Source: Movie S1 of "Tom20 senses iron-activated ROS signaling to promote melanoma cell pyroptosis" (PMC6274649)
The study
The authors treat cultured human melanoma cells with iron, alone or together with compounds that raise ROS, and test how the cells respond and which mitochondrial and other proteins are involved.

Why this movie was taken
It accompanies the first experiments, in which A375 human melanoma cells were given CCCP (a mitochondrial uncoupler, used here to activate oxidative stress) with or without added iron (FeSO4). The text cites the movie for the combined treatment; in the matching figure the doses are 20 µM CCCP and 100 µM FeSO4, for up to 24 h. The movie's own legend was not available, so the exact treatment, dose and time of drug addition are inferred. It is a single-panel, greyscale, transmitted-light view of one field of cells, with no visible fluorescent marker. There is no printed clock or scale bar; frame interval and pixel size are not known.

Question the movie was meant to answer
What happens over time, if anything, to the shape and appearance of individual melanoma cells under this treatment?

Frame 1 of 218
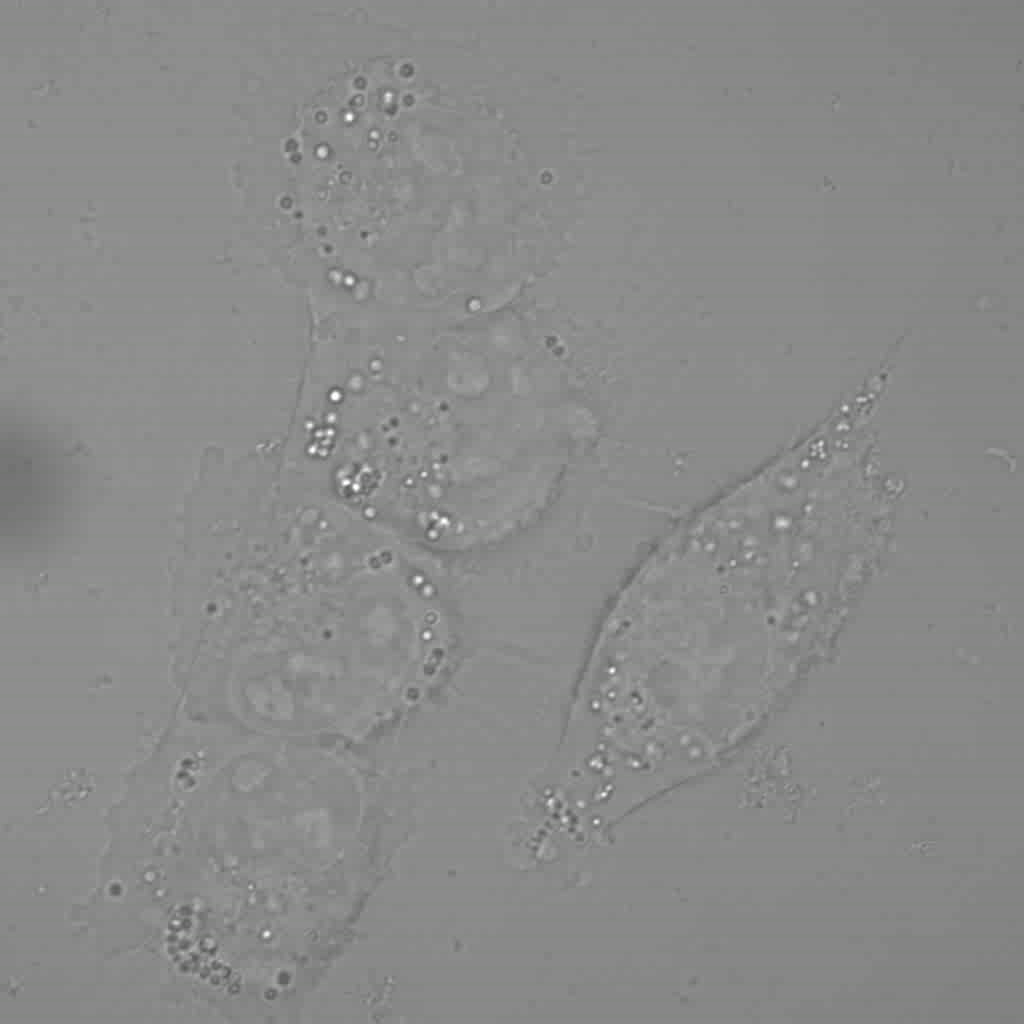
These five A375 melanoma cells are still attached and look alive, with no clear sign yet of injury. Four adhere in a chain of contacting, well-spread cells, their thin margins almost merging with the substrate. The fifth is spindle-shaped, drawn out between two tapered ends, and its thicker edges suggest more contractile tension. Fine strands between it and the chain are probably retraction fibres or thin protrusions. Nuclei are smooth in outline where they can be traced, and the pale bodies inside are probably nucleoli. The refractile granules clustered in the cytoplasm are probably lipid droplets and endolysosomes; whether each looks bright or dark depends mostly on focus, so brightness does not identify it.

Normally, mitochondria use a proton gradient to make ATP, which powers the ion pumps that hold cell volume steady, while antioxidants and ferritin keep ROS and reactive iron in check. CCCP collapses that gradient and raises ROS; added Fe²⁺ can turn peroxide into hydroxyl radicals. The experiment asks whether the combination overwhelms these defences and, if so, how cells fail: shrinkage and fragmentation would suggest apoptosis, swelling with ballooning membrane a lytic death. The low contrast of these flat cells is the baseline; time since drug addition is unknown.

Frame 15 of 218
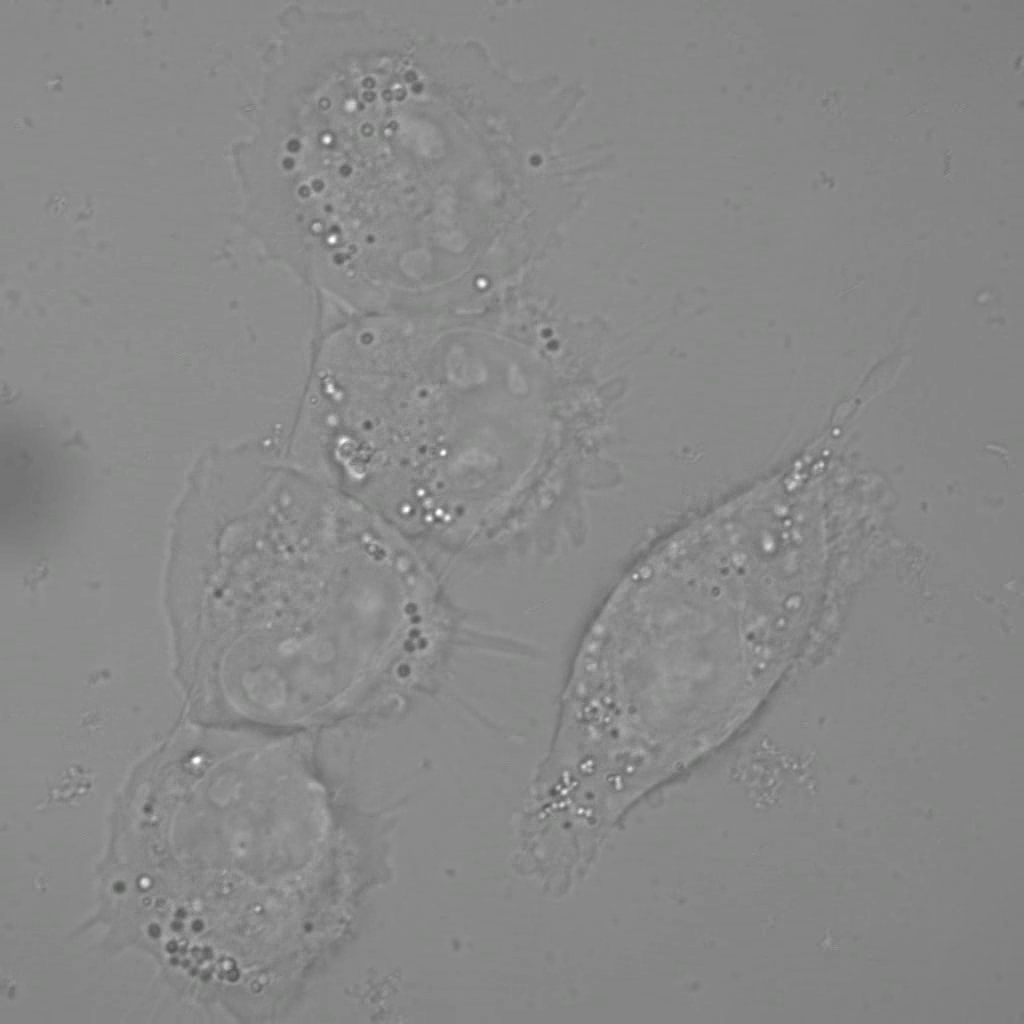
The cells are remodelling their edges while staying alive and attached, so cytoskeletal activity is the main change, not injury. The spindle cell's thicker body becomes clearly set off from a thin, ruffled sheet that pushes outward along its far flank, probably driven by actin polymerisation. At its upper end, granules move back toward the body and leave a narrow, beaded tail, as expected if that tip is withdrawing. In the chain, free margins now carry lobes and fine spikes; these could be filopodia, or retraction fibres left where an edge pulled in. Slightly sharper focus also makes some margins easier to see.

Granules rearrange in every cell, suggesting that transport continues and some ATP remains. If CCCP is already present, glycolysis, which A375 cells use heavily, probably supplies it. Nuclei and nucleoli remain intact, with no ballooning, fragmentation or general shrinkage. Ruffling could be an early stress response, but untreated melanoma cells ruffle too.

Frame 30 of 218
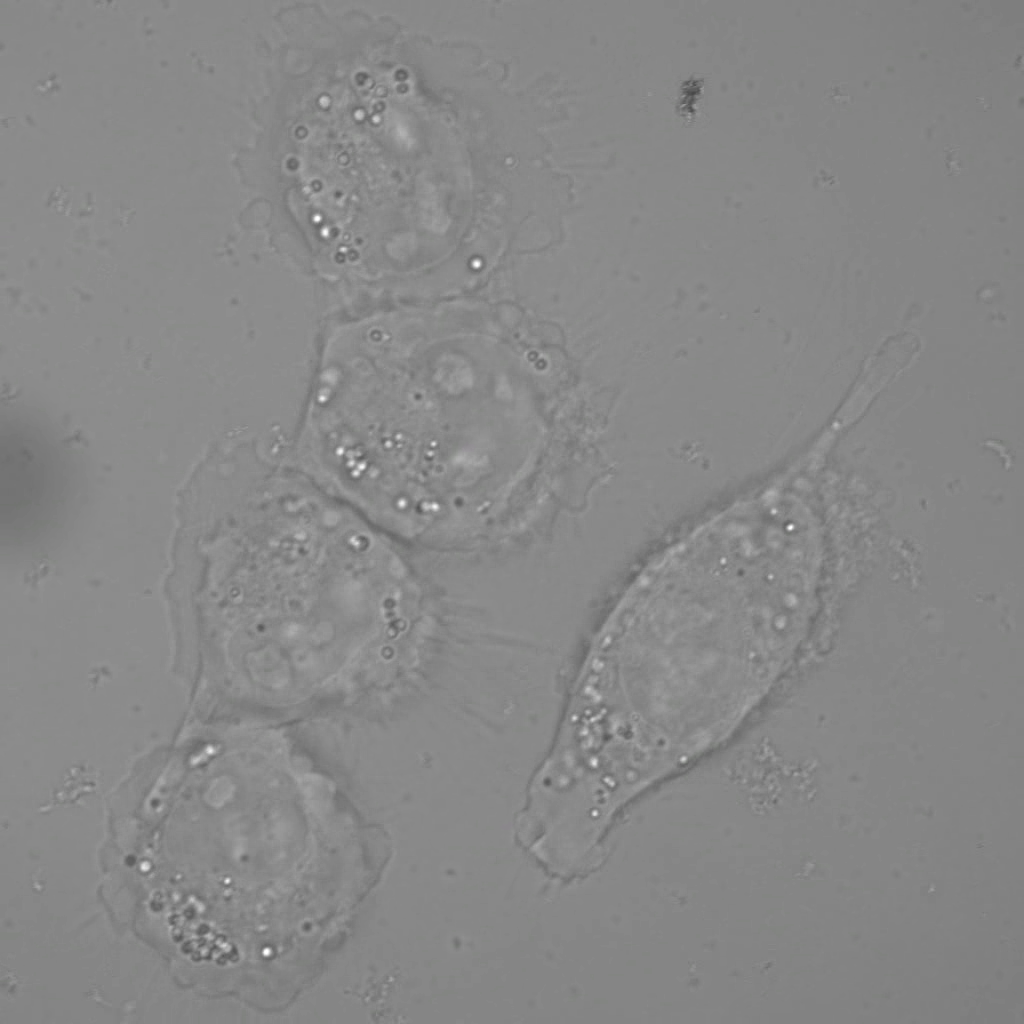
The cells are still alive and reshaping their edges, but some bodies are starting to pull in. The top chain cell's granular body and nucleus become more compact, and the third cell's free side retreats slightly, leaving a denser fringe of probable retraction fibres. Actomyosin contraction or weakened adhesion could cause this, and ordinary motility could too. Elsewhere, smooth, rounded lobes replace many spikes, especially around the bottom cell. They are probably thin lamellipodia; early blebs are possible, but none balloons.

The spindle cell clears granules from its lower end, which becomes a thin, smooth-edged sheet, as their transport or cytoplasmic flow carries them toward the body. Its upper tail persists, lengthens slightly and gains a broad, blunt tip, so my earlier reading of withdrawal looks wrong. Nucleoli remain visible and no cell fragments or swells, so this is remodelling with slight contraction, not recognisable death. Fainter nuclear outlines and changing granule brightness may reflect focus.

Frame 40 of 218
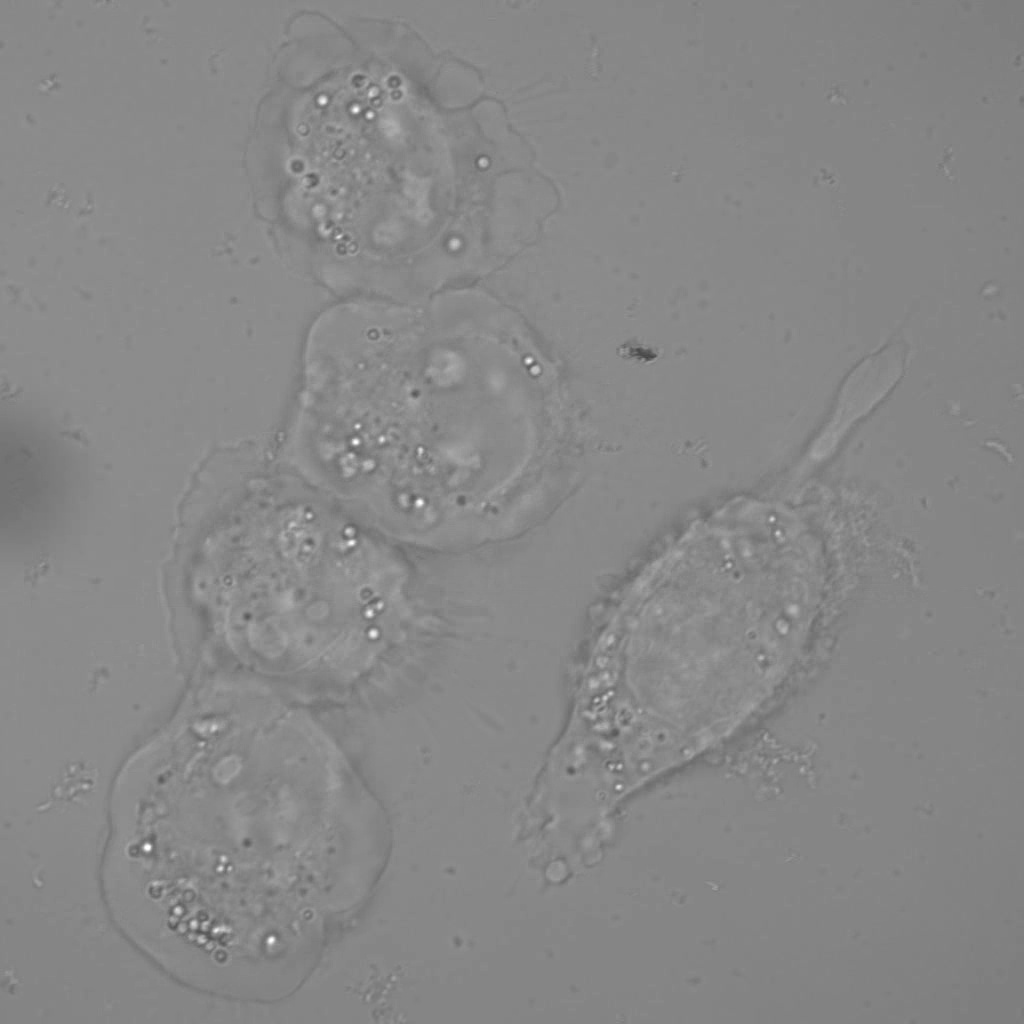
At least three cells now appear to be swelling at their edges, the first hint that they may be losing volume control. The bottom cell progressively replaces its scalloped margin with one smooth, rounded rim, clear of granules, that bulges toward its neighbour. The second cell smooths much of its outline in the same way, and the top cell raises several rounded, clear lobes. Fluid may be lifting the membrane from a weakened actin cortex, so early blebbing now seems likelier than my earlier reading of lamellipodia, though spreading remains possible. Failing ion pumps or a leaky membrane could admit the water; unlabelled cells cannot distinguish these.

The spindle cell's lower sheet collapses into a ragged end with a small round bleb, while its upper tail swells into a club. The third cell instead becomes compact, and its long fibres fade, so the response is uneven. Nucleoli persist and no cell breaks apart, so death is not yet established.

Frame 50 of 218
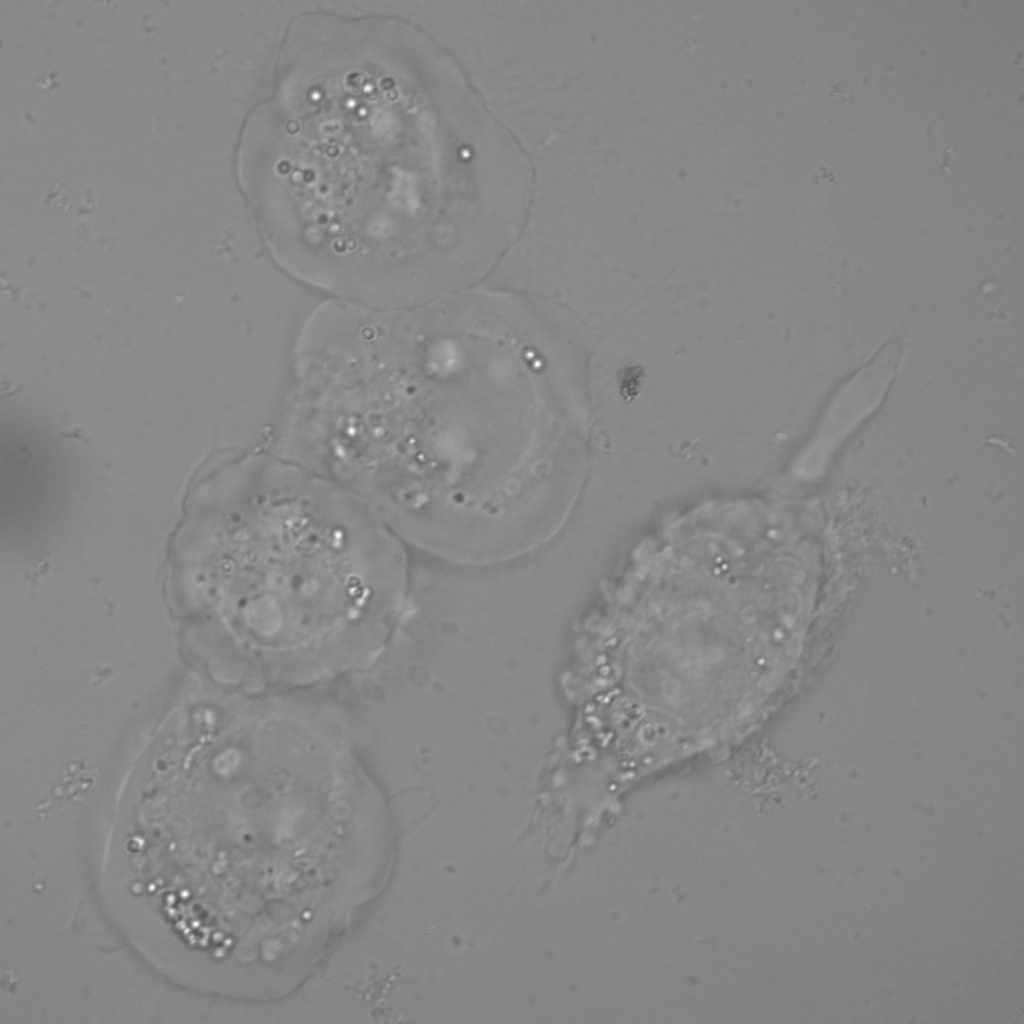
The chain cells are converging on swelling at the edge, which strengthens the case for failing volume control. The top cell's separate clear lobes merge into one smooth rim, and the second cell's free side fills out into a rounded margin. The third cell, which I had described as responding differently, now joins them: its fringe fades, small lobes appear, and these largely join into a smoother rim. It was probably later rather than resistant. Merged rims that stay out suggest broad separation of membrane from the actin cortex with fluid beneath, though flat spreading cannot be excluded without a height measurement.

The spindle cell shortens and broadens, its lower end draws in, and small knobs crowd one flank. Cortical contraction is probably driving these blebs, while its club-shaped tail widens toward the body. Granules in the top and second cells mostly hold their places as the margins move, so the change is concentrated at the periphery. Nucleoli persist and no cell fragments or visibly bursts, so lysis is not yet shown.

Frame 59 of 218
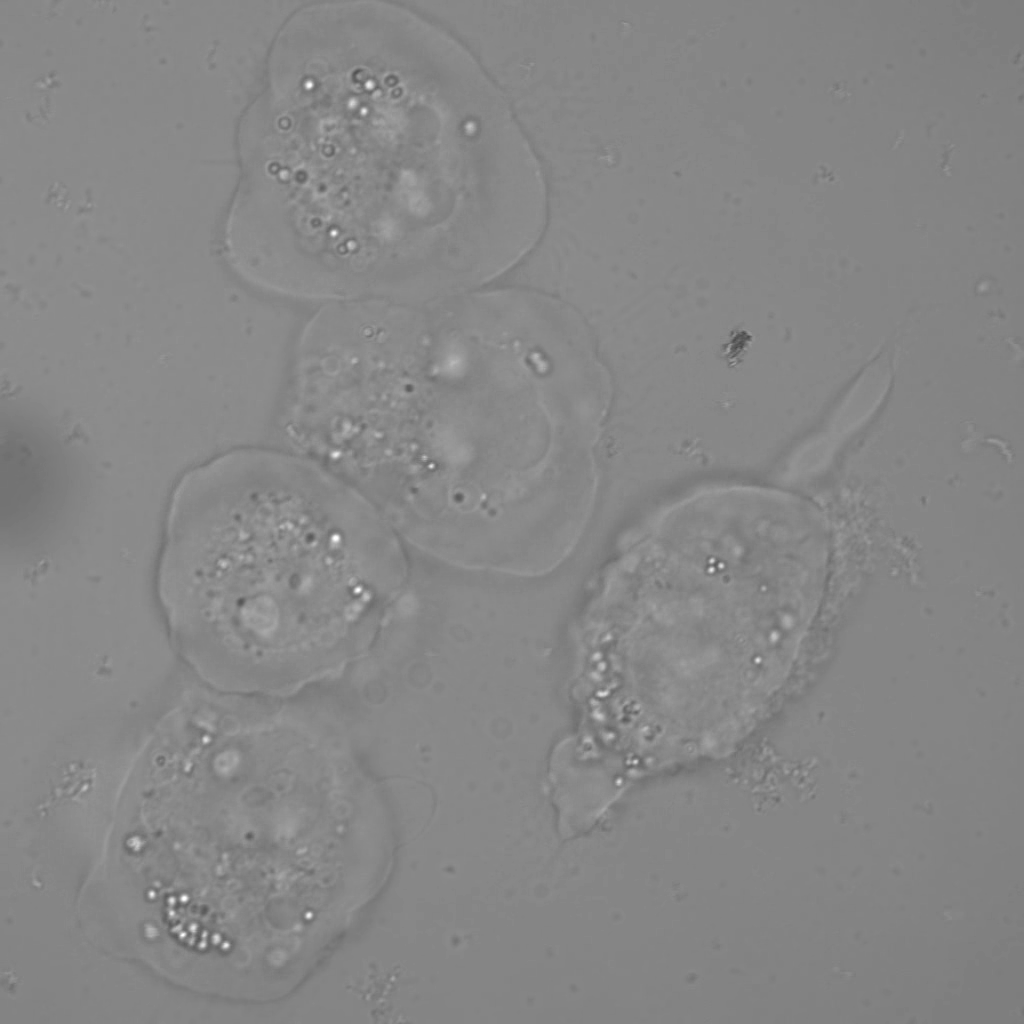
All five cells now share the smooth, granule-free swelling at the edge, which makes a common failure of volume control more likely than separate motile behaviours. The spindle cell joins last: the knobs over its upper shoulder give way to one continuous rounded rim, and its ragged lower end fills into a single clear lobe, though small blebs persist along one flank. Its tail narrows partway along instead of continuing to widen.

In the chain, the bottom cell inflates a clear lobe beside its granule cluster from the start of the interval and broadens it, while a paler, out-of-focus bulge rises on the same side. The third cell's scalloped outer edge rounds out over the same frames, but its edge facing the bottom cell stays scalloped. The top and second cells extend their margins outward while most granules stay in place, as expected if membrane is lifting off the cortex over incoming fluid. Blebs that never retract suggest the cortex is not being rebuilt beneath them, perhaps because ATP is short, but flat spreading still cannot be excluded. Nucleoli persist and no cell bursts or fragments.

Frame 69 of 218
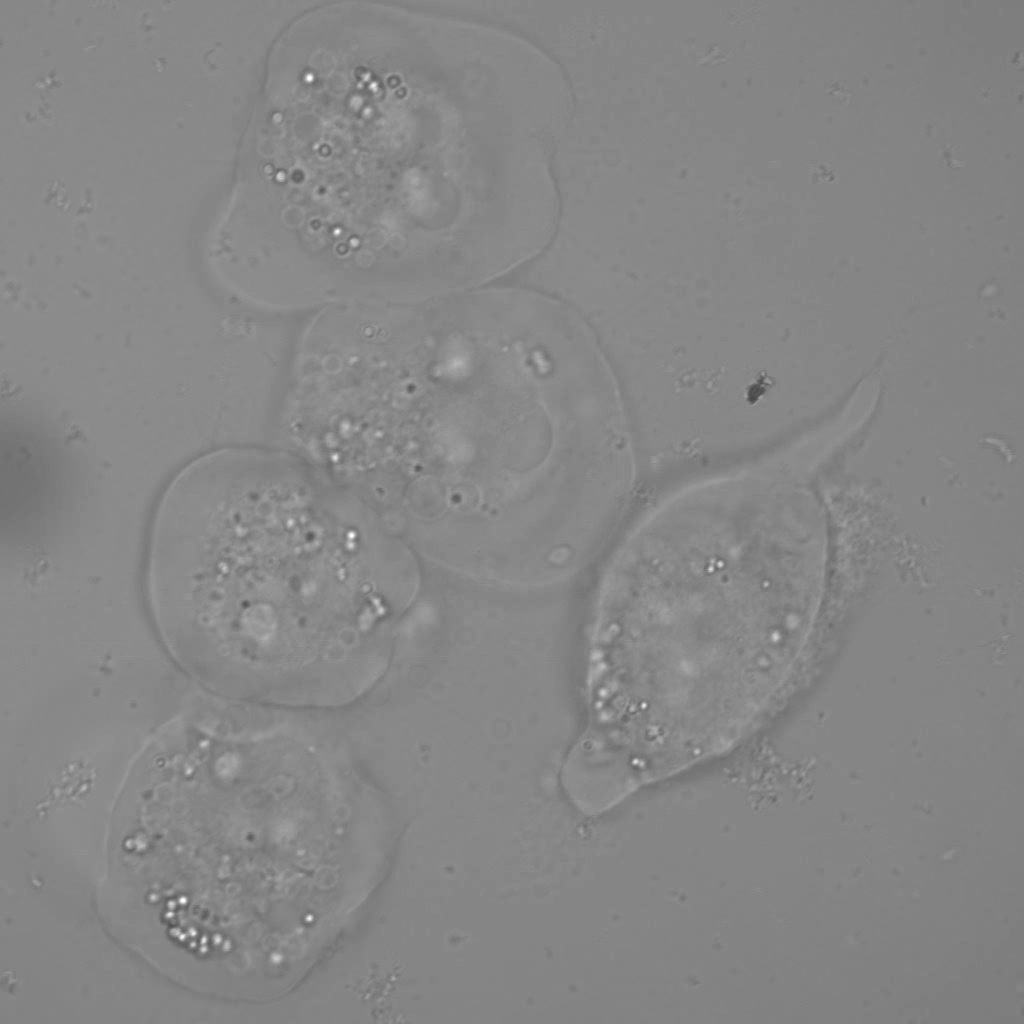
The cells are probably still taking up water, and the swelling now reshapes whole outlines: membrane under outward pressure rounds out, erasing notches and spikes. The spindle cell shows this most clearly. The small blebs along its flank merge progressively into one smooth rim, its lower lobe rounds into a single clear bulge, and the base of its tail widens into the shoulder. Fewer small blebs suggests that membrane detachment is overtaking local cortical contraction.

In the chain, the second and third cells become rounder and the top cell pushes out a broad clear lobe, while most granules stay behind. The bottom cell draws in the lobe beside its granules but enlarges the pale bulge on its outer side. That bulge lies out of focus and passes over debris on the substrate, so it probably balloons upward rather than spreading along the dish.

Thin-walled, clear vesicles also become easier to see among the granules, especially in the top and second cells. These may be swollen endolysosomes, ER or mitochondria, though a focus shift could reveal existing ones. Nuclear outlines remain traceable where in focus, and no cell visibly bursts or fragments.

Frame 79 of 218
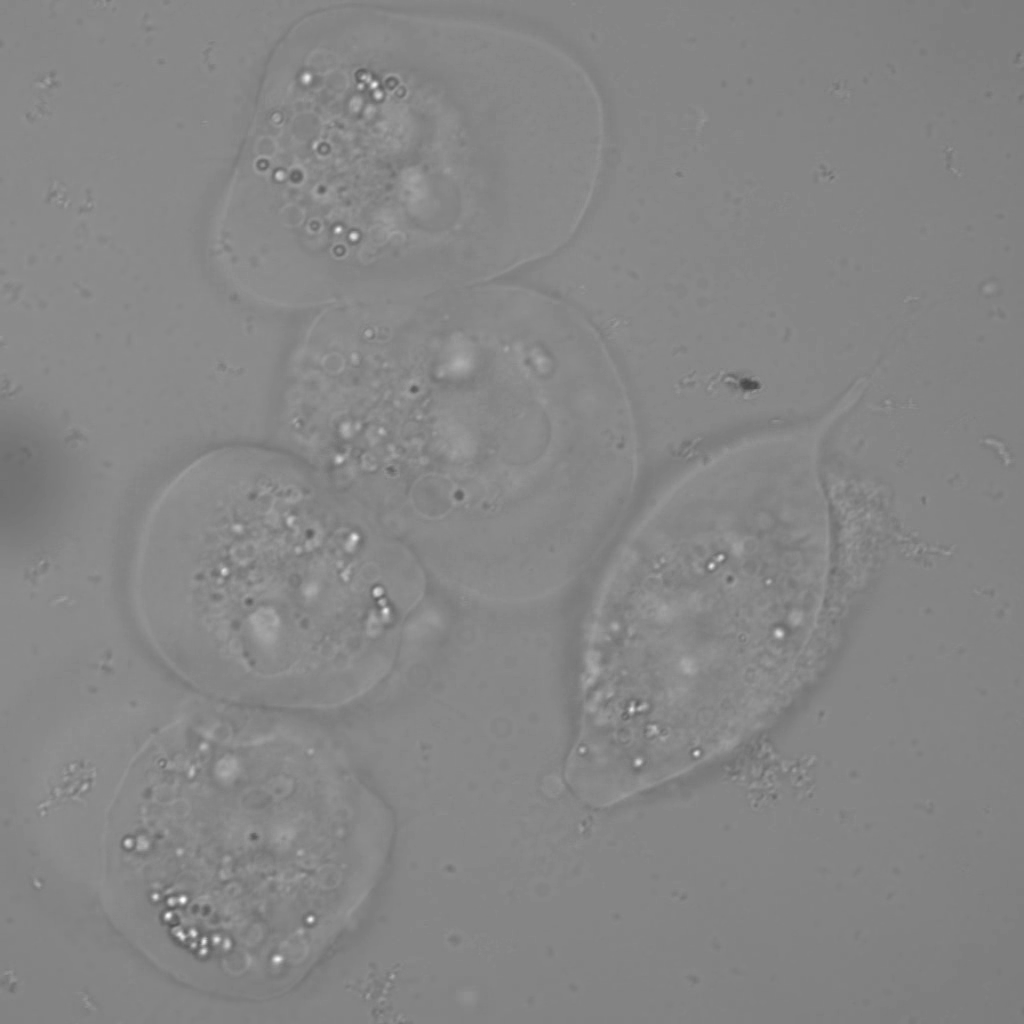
The cells are probably still gaining volume, and pressure is now erasing the last local shapes that the cytoskeleton held. The top cell fills the notch in its free side early in the interval, then pushes that whole margin steadily outward while its granules stay almost in place. The spindle cell takes the base of its tail into a rounded shoulder, leaving a short, thin stub with a fine strand beyond it. The waist above its lower lobe opens, so lobe and body become one compartment, as expected if the cortical ring pinching it weakens. A small clear bleb remains beside that end.

The second and third cells expand slightly. The bottom cell's focused outline barely changes, but its pale balloon, lying above the focal plane or close to it, keeps widening on the outer side. A small body keeps shifting over the second cell's clear margin, perhaps an organelle drifting in dilute fluid, or debris above it.

Nuclear outlines remain traceable in the top and second cells, and no cell collapses or fragments. Membranes therefore appear to be containing the swelling, though small leaks would not show.

